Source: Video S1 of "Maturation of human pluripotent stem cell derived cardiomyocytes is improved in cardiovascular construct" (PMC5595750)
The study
The authors culture cardiomyocytes derived from human pluripotent stem cells either alone (monoculture) or on top of a vascular-like network made of human foreskin fibroblasts and human umbilical vein endothelial cells (cardiovascular construct). They compare cell shape, gene expression, electrical activity, calcium transients and drug responses.

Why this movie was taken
It is the monoculture example, the control for the films of the construct. Cardiomyocytes were dissociated from beating aggregates and seeded on gelatin in medium with 5% serum. The stem cell line (H7 embryonic or UTA.04602.WT induced), differentiation method and culture day are not stated for this film. It is a single transmitted-light view, apparently phase contrast, with a 20x magnification; no fluorescent marker or drug is mentioned. Non-cardiomyocytes may also be present. No clock or scale bar is printed, and the frame interval is not given.

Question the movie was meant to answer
Do the cells in monoculture contract, and if so, where, how strongly and with what coordination across the field?

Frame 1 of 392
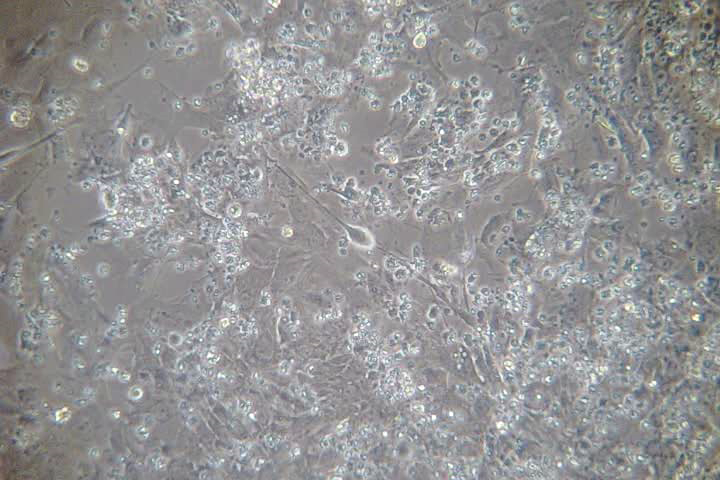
Cardiomyocytes derived from human pluripotent stem cells have been dissociated from beating aggregates and replated on gelatin, and here they must rebuild a working tissue without a supporting vascular network. In such cells generally, spontaneous depolarisation opens L-type calcium channels, further calcium leaves the sarcoplasmic reticulum, and sarcomeres shorten; gap junctions pass the impulse on, so coordination depends on how well neighbours are connected. These cells usually have immature, poorly aligned myofibrils, and gelatin on plastic is stiff, so shortening may be slight.

The culture has reattached unevenly. Rounded, phase-bright cells sit in clumps, some joined by thin, flat or spindle-shaped cells, while cell-poor gaps separate other clumps. One cell with a bright, teardrop-shaped body extends a long, thin process toward a neighbouring clump. The clumps are probably where cardiomyocytes concentrate, and the flat cells may be fibroblast-like non-cardiomyocytes, but without a marker shape cannot settle identity; some round, refractile bodies are probably dead or loosely attached cells. No common fibre direction runs across the culture, so any pull would probably be local and differently oriented from clump to clump. A single frame cannot show beating: the test is whether clumps shorten and relax repeatedly, and whether they do so together.

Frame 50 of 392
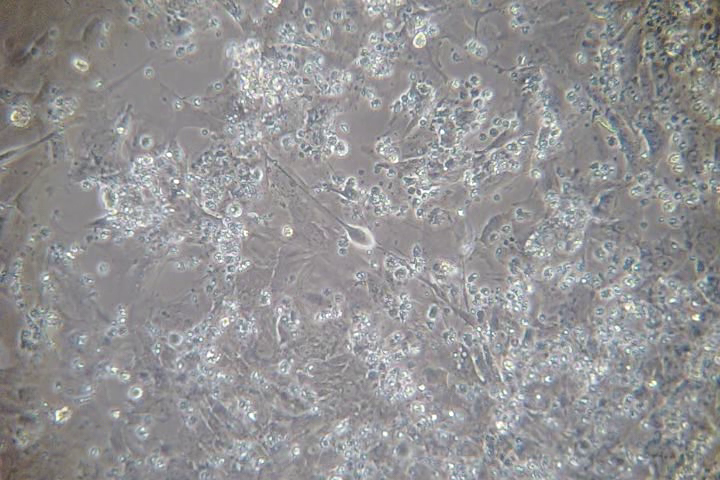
Cardiomyocytes in several clumps are beating: they shorten, draw their neighbours inward and let them return, twice in this interval, peaking near frames 17 and 38. The strokes are small, at most about a tenth of a rounded cell's diameter, so they are easily lost when only a few moments are compared. They are largest in the dense cell sheet and along the crowded edge beyond the compact clump, and about half as large in the compact clump itself. The motion converges within several clumps, so these areas are probably shortening actively and not only being dragged. The teardrop cell, its process and isolated round cells in the gaps stay still, so the strokes are not a shake of the dish.

Separate clumps beat almost together, which fits an impulse passed between them through gap junctions, although none is visible here. The small, differently directed strokes fit poorly aligned myofibrils working against firm attachments. By frame 50 the clumps are at rest between beats.

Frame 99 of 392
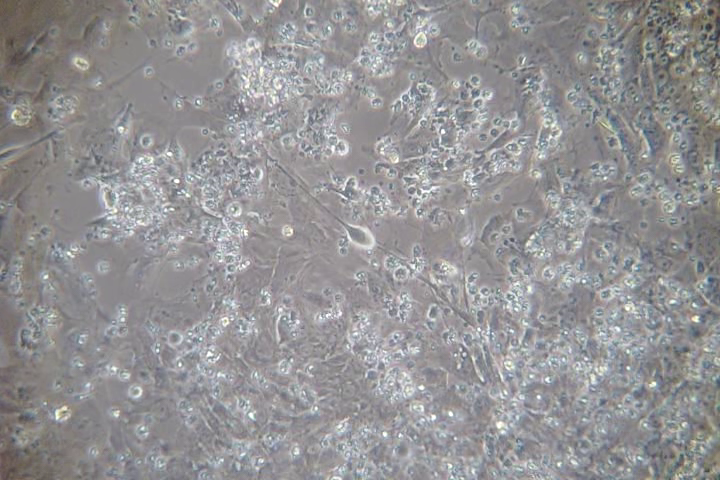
The cardiomyocytes keep beating to the same rhythm, with contractions peaking near frames 60 and 81 and a third already under way at frame 99. Beats follow one another every 21 or 22 frames, which points to a steady pacemaker, probably cells whose membranes depolarise spontaneously. The compact clump beyond the teardrop-shaped cell shortens and relaxes with the dense sheet, while the teardrop cell's process is neither stretched nor slackened, so the pull falls away within a short distance.

Each twitch stays above half its height for about ten frames. At ordinary video speed that would be 0.3 to 0.4 seconds, at about 70 to 80 beats a minute. In single human stem-cell-derived cardiomyocytes, shortening alone took about 0.16 to 0.45 seconds and rates ranged from 12 to 66 a minute [PMC3984432]. The smooth twitch therefore suggests real-time filming, with a fairly brisk beat, although the frame interval is not given.

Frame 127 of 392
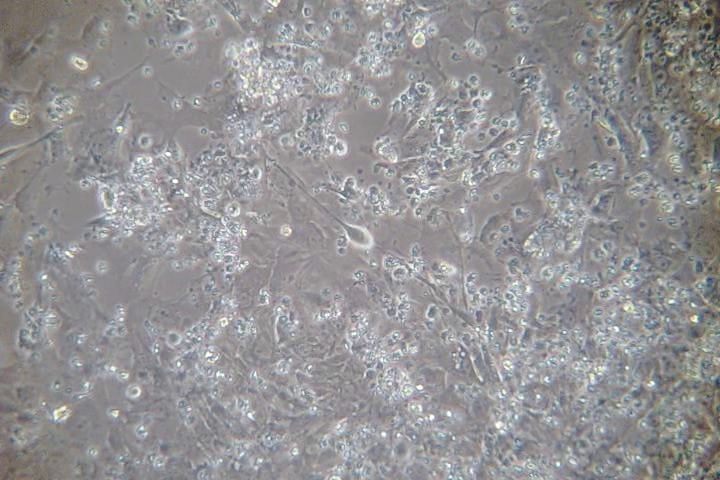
The cardiomyocytes contract again, peaking near frames 103 and 125, so at frame 127 many clumps are still drawn in. Both beats keep the earlier interval and a similar size. The dense sheet, the compact clump and the clumps on the other side of the teardrop cell begin to shorten within about two frames of one another, a small part of the cycle. Gap-junction conduction could do this even through thin bridging cells; the order in which the areas start cannot be trusted at this time resolution.

The whole culture is also displaced slightly in one direction as the shading at the crowded edge deepens. Isolated round cells in the gaps share this slow shift, so it is movement of the dish or optics and not a pull. The beats are separate from it: they return each time and point in different directions in different clumps. The teardrop cell's process keeps its length throughout.

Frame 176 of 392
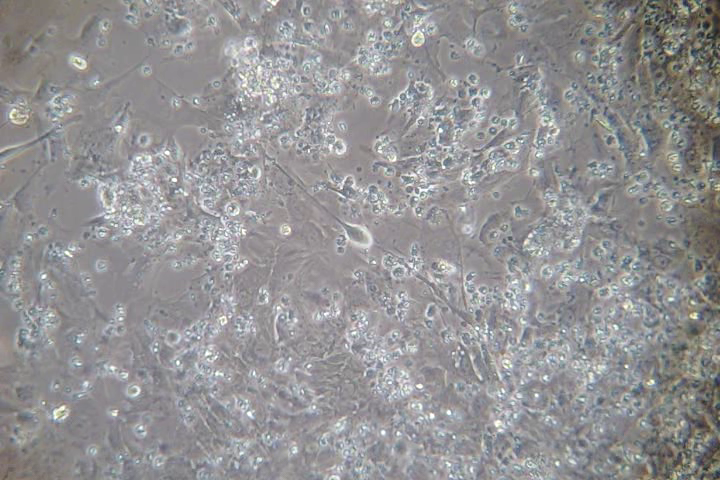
The cardiomyocytes complete two more beats, peaking near frames 147 and 169, and by frame 176 most clumps have largely relaxed from the second. The slight shift shared by the whole culture early in this interval does not interrupt the rhythm, so the cells were not visibly disturbed by whatever moved the dish or optics. The compact clump twitches with the dense sheet beyond it. Isolated round cells, the teardrop cell and most spindle cells beside the shaded edge barely move; they are probably not contracting, but the film cannot say what they are.

Shortening takes only a few frames and relaxation is slower, as expected when myosin is switched on by a quick rise in calcium and released as calcium is pumped back into the sarcoplasmic reticulum. That sequence is known for cardiomyocytes generally; calcium itself is not recorded here. The clumps return to the same rest position after each stroke.

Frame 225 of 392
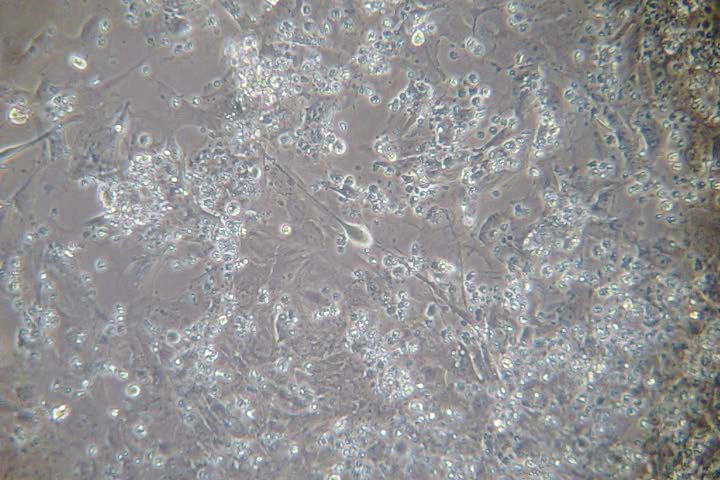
The cardiomyocytes beat twice more, peaking near frames 190 and 211, and rest again by frame 225. The strokes in the dense sheet, the compact clump and the clumps on the far side of the teardrop cell remain in step and have not faded, so neither pacing nor force has visibly failed. The teardrop cell and its process stay still between the moving clumps, which shows how local the strokes are.

One pale, blurred rounded body between the teardrop cell and the compact clump keeps moving the same way while the attached cells around it stay put. It has travelled about three cell diameters since the start, without the return stroke of a twitch. That distance, covered during only about ten heartbeats, is far too fast for crawling if the beat rate is physiological. It is probably a loose or dead cell above the layer, carried by medium.

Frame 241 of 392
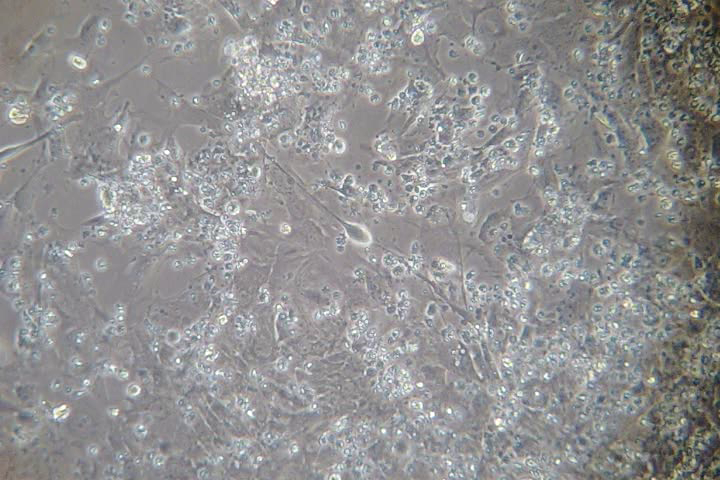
The cardiomyocytes fit one complete beat into this short interval: they shorten to a peak near frame 233 and have mostly relaxed by frame 241. The stroke is seen across the separate beating clumps, including the compact clump beyond the teardrop-shaped cell, and has the same size as those before it. The interval from the previous beat is again about 22 frames, so pacing remains regular. Because the interval begins and ends near rest, comparing only those two moments would hide the whole contraction.

The teardrop cell's process stays straight and equally long during the stroke, so it carries no detectable pull from the clump it reaches. The pale, blurred body noted earlier creeps on slightly in its own direction without following the twitch, as a loose body in the medium would.

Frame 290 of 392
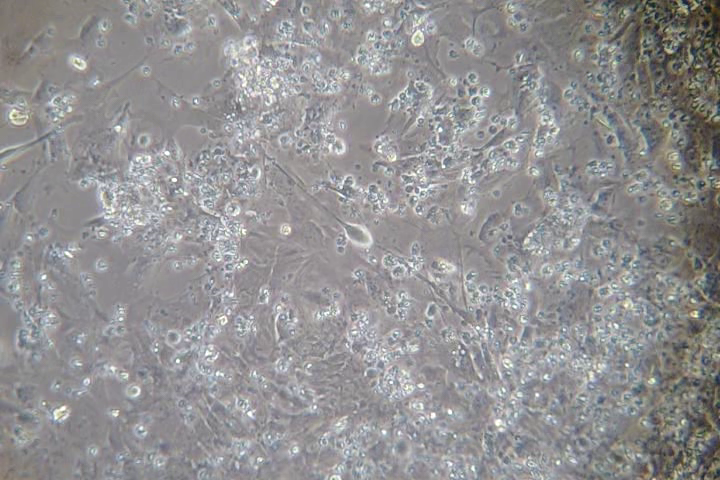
The cardiomyocytes contract and relax twice more, peaking near frames 255 and 277, and are at rest by frame 290. The compact clump pulls inward with each beat and returns, while the largest strokes are still in the dense sheet and along the crowded edge, where closely packed cells can pull together. This is the pattern expected if force adds up where many cardiomyocytes lie side by side, though a higher share of cardiomyocytes there would look the same. The teardrop cell's process again keeps its length.

The rhythm now extends over a dozen beats with intervals that vary by no more than about a frame. Separate clumps still shorten together, so they are probably electrically coupled and follow one pacemaker, which may lie outside this view. The pale body noted earlier drifts on and now overlaps a small bright speck, which is why it looks more compact.

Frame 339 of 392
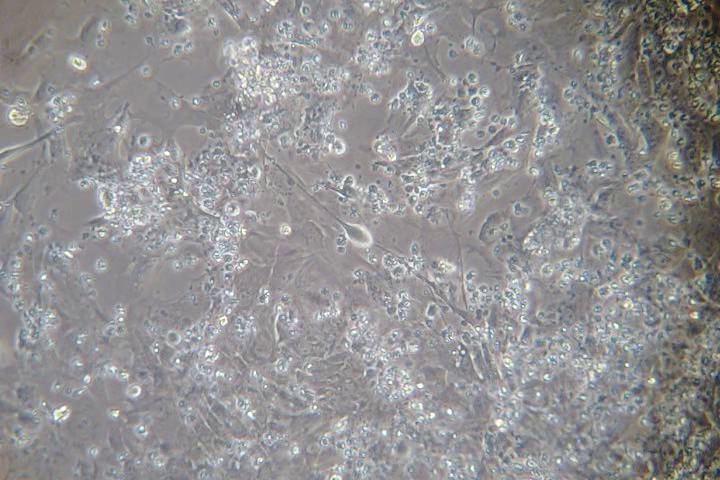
The cardiomyocytes beat twice more, peaking near frames 298 and 320, and at frame 339 are close to the height of a third contraction. In the crowded region beyond the teardrop-shaped cell, the compact clump again draws in and releases in time with the dense sheet, while the flat and elongated cells around it move much less. The teardrop cell's process stays straight. Strokes differ in direction from clump to clump, so they do not add up to one pull across the culture, as the lack of a common fibre direction led me to expect.

Electrical timing and mechanical order are therefore different things here: the clumps fire almost together but shorten along their own axes. In spontaneously beating sheets of such cells, excitation spreads from one region while contraction starts at several sites [PMC7511828]. Whether that happens here would need a voltage recording.

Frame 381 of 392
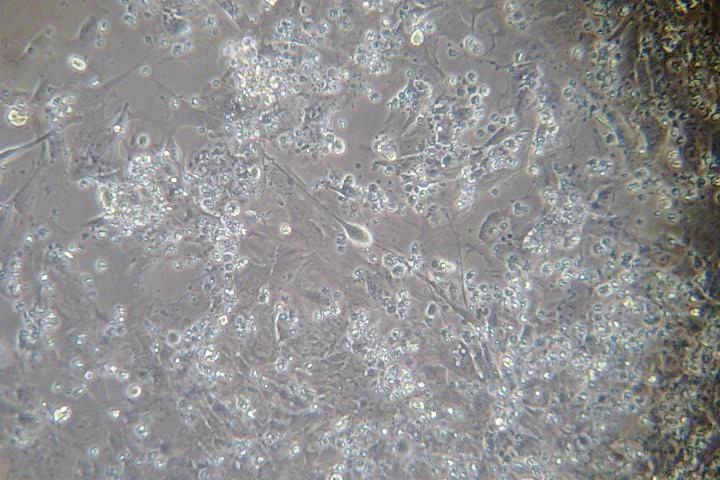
The cardiomyocytes break their steady rhythm once. After contracting near frame 341 they rest for longer than before and shorten next near frame 371, an interval of about 30 frames instead of 22; by frame 381 most clumps have relaxed again. The delay appears in the compact clump, the dense sheet and the clumps on the far side of the teardrop cell alike. Independent clumps that merely shared a similar rate would not be expected to pause together, so this is the best evidence here that one pacemaker drives them through electrical connections. A late pacemaker discharge, or a beat that failed to leave it, could each cause the pause.

The densest cells along the crowded, shaded edge still show some of the largest strokes, despite the shading. The delayed beat is about as strong as its neighbours, so the longer rest did not visibly increase the force. The teardrop cell's process remains still.

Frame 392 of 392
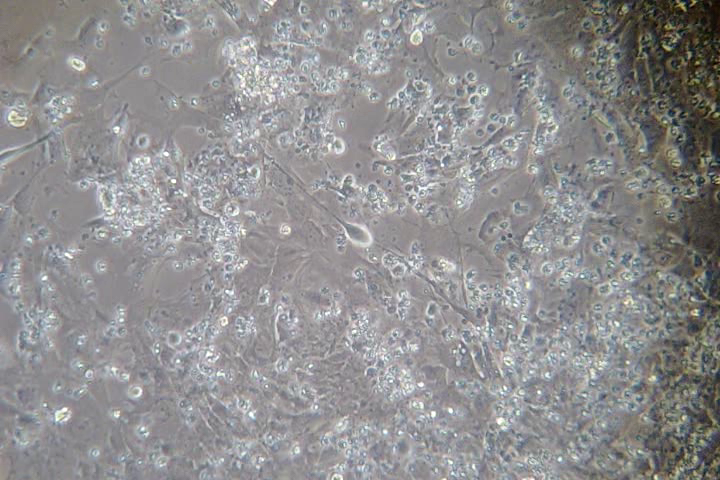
The cardiomyocytes end the film at the start of another beat. The clumps are at rest until about frame 387, then the dense sheet, the compact clump and the clumps on the far side of the teardrop cell begin to shorten together; the film stops before they relax. The spacing from the previous beat has returned to about the usual length, so the long pause was a single event within this recording. The whole culture also turns and shifts slightly at the end, including isolated cells, which is movement of the dish or camera; the local shortening remains once that shared motion is discounted.

This area of the monoculture therefore contains living muscle that beats repeatedly, with small strokes confined to separate clumps but timed together. The teardrop cell's process neither stretches nor slackens to the end. Voltage or calcium recording could show where the beat begins, and a sarcomere marker could tell shortening cells from those that are dragged.

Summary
Stem-cell-derived cardiomyocytes fire spontaneously: calcium enters, the sarcoplasmic reticulum releases more, sarcomeres shorten, and gap junctions pass the impulse on. Here, cells replated on gelatin form clumps separated by gaps and bridged by flat or spindle-shaped cells, some probably not cardiomyocytes. The clumps beat throughout: 17 complete contractions, from frame 17 to frame 371, and an eighteenth starting as the film ends. Beats come every 21 or 22 frames except for one interval of about 30, between frames 341 and 371. Each twitch lasts about ten frames at half height and returns to the same rest position. The strokes are small, and the teardrop cell and isolated round cells do not share them.

With no clock, times are frame numbers only. If the film runs at ordinary video speed, the rate is about 70 to 80 beats a minute. A slow shift near frame 127 and a slight turn at the end involve the whole culture and are movement of the dish or camera.

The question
Yes, the monoculture contracts. The dense sheet and the crowded, shaded edge move most, by up to about a tenth of a rounded cell's diameter. The compact clump moves about half as far, as do some clumps on the other side of the teardrop cell. Rather more than half of this field moves in time with the beat, part of it perhaps by being dragged; the cell-poor gaps, the teardrop cell and many spindle cells stay still. Coordination is good in time and poor in direction: the areas begin to shorten within about two frames of one another, but each pulls along its own axis toward its own centre. So contraction is modest and mechanically local, yet probably set by one shared pacemaker. Force, calcium and voltage were not measured, and the order in which areas start cannot be resolved.

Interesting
1. The beating clumps all wait through the one long interval together. This favours electrical coupling over separate pacemakers with similar rates. I am confident of the pause and its extent, not of its cause. Voltage imaging over a wider field, with and without a gap-junction blocker, would distinguish a late pacemaker from a failed impulse.

2. A pale, blurred body moves between four and five cell diameters in one direction during about 17 beats, while its neighbours stay put. That is far too fast for crawling if the beat rate is physiological, so it is probably a loose cell carried by medium. The thin strand along its path was already partly visible at the start and was uncovered as the body passed, so it is not a trailing process. A viability dye and a gentle wash would test this.

3. The teardrop cell holds a long, straight process toward a beating clump but is not measurably pulled. It could be a stable electrical bridge, or a fibroblast-like or even neuron-like cell with no part in the beat. The stillness is clear; identity and function are guesses. Staining for vimentin, βIII-tubulin, troponin T and connexin 43, then cutting the process during calcium imaging, would test both.

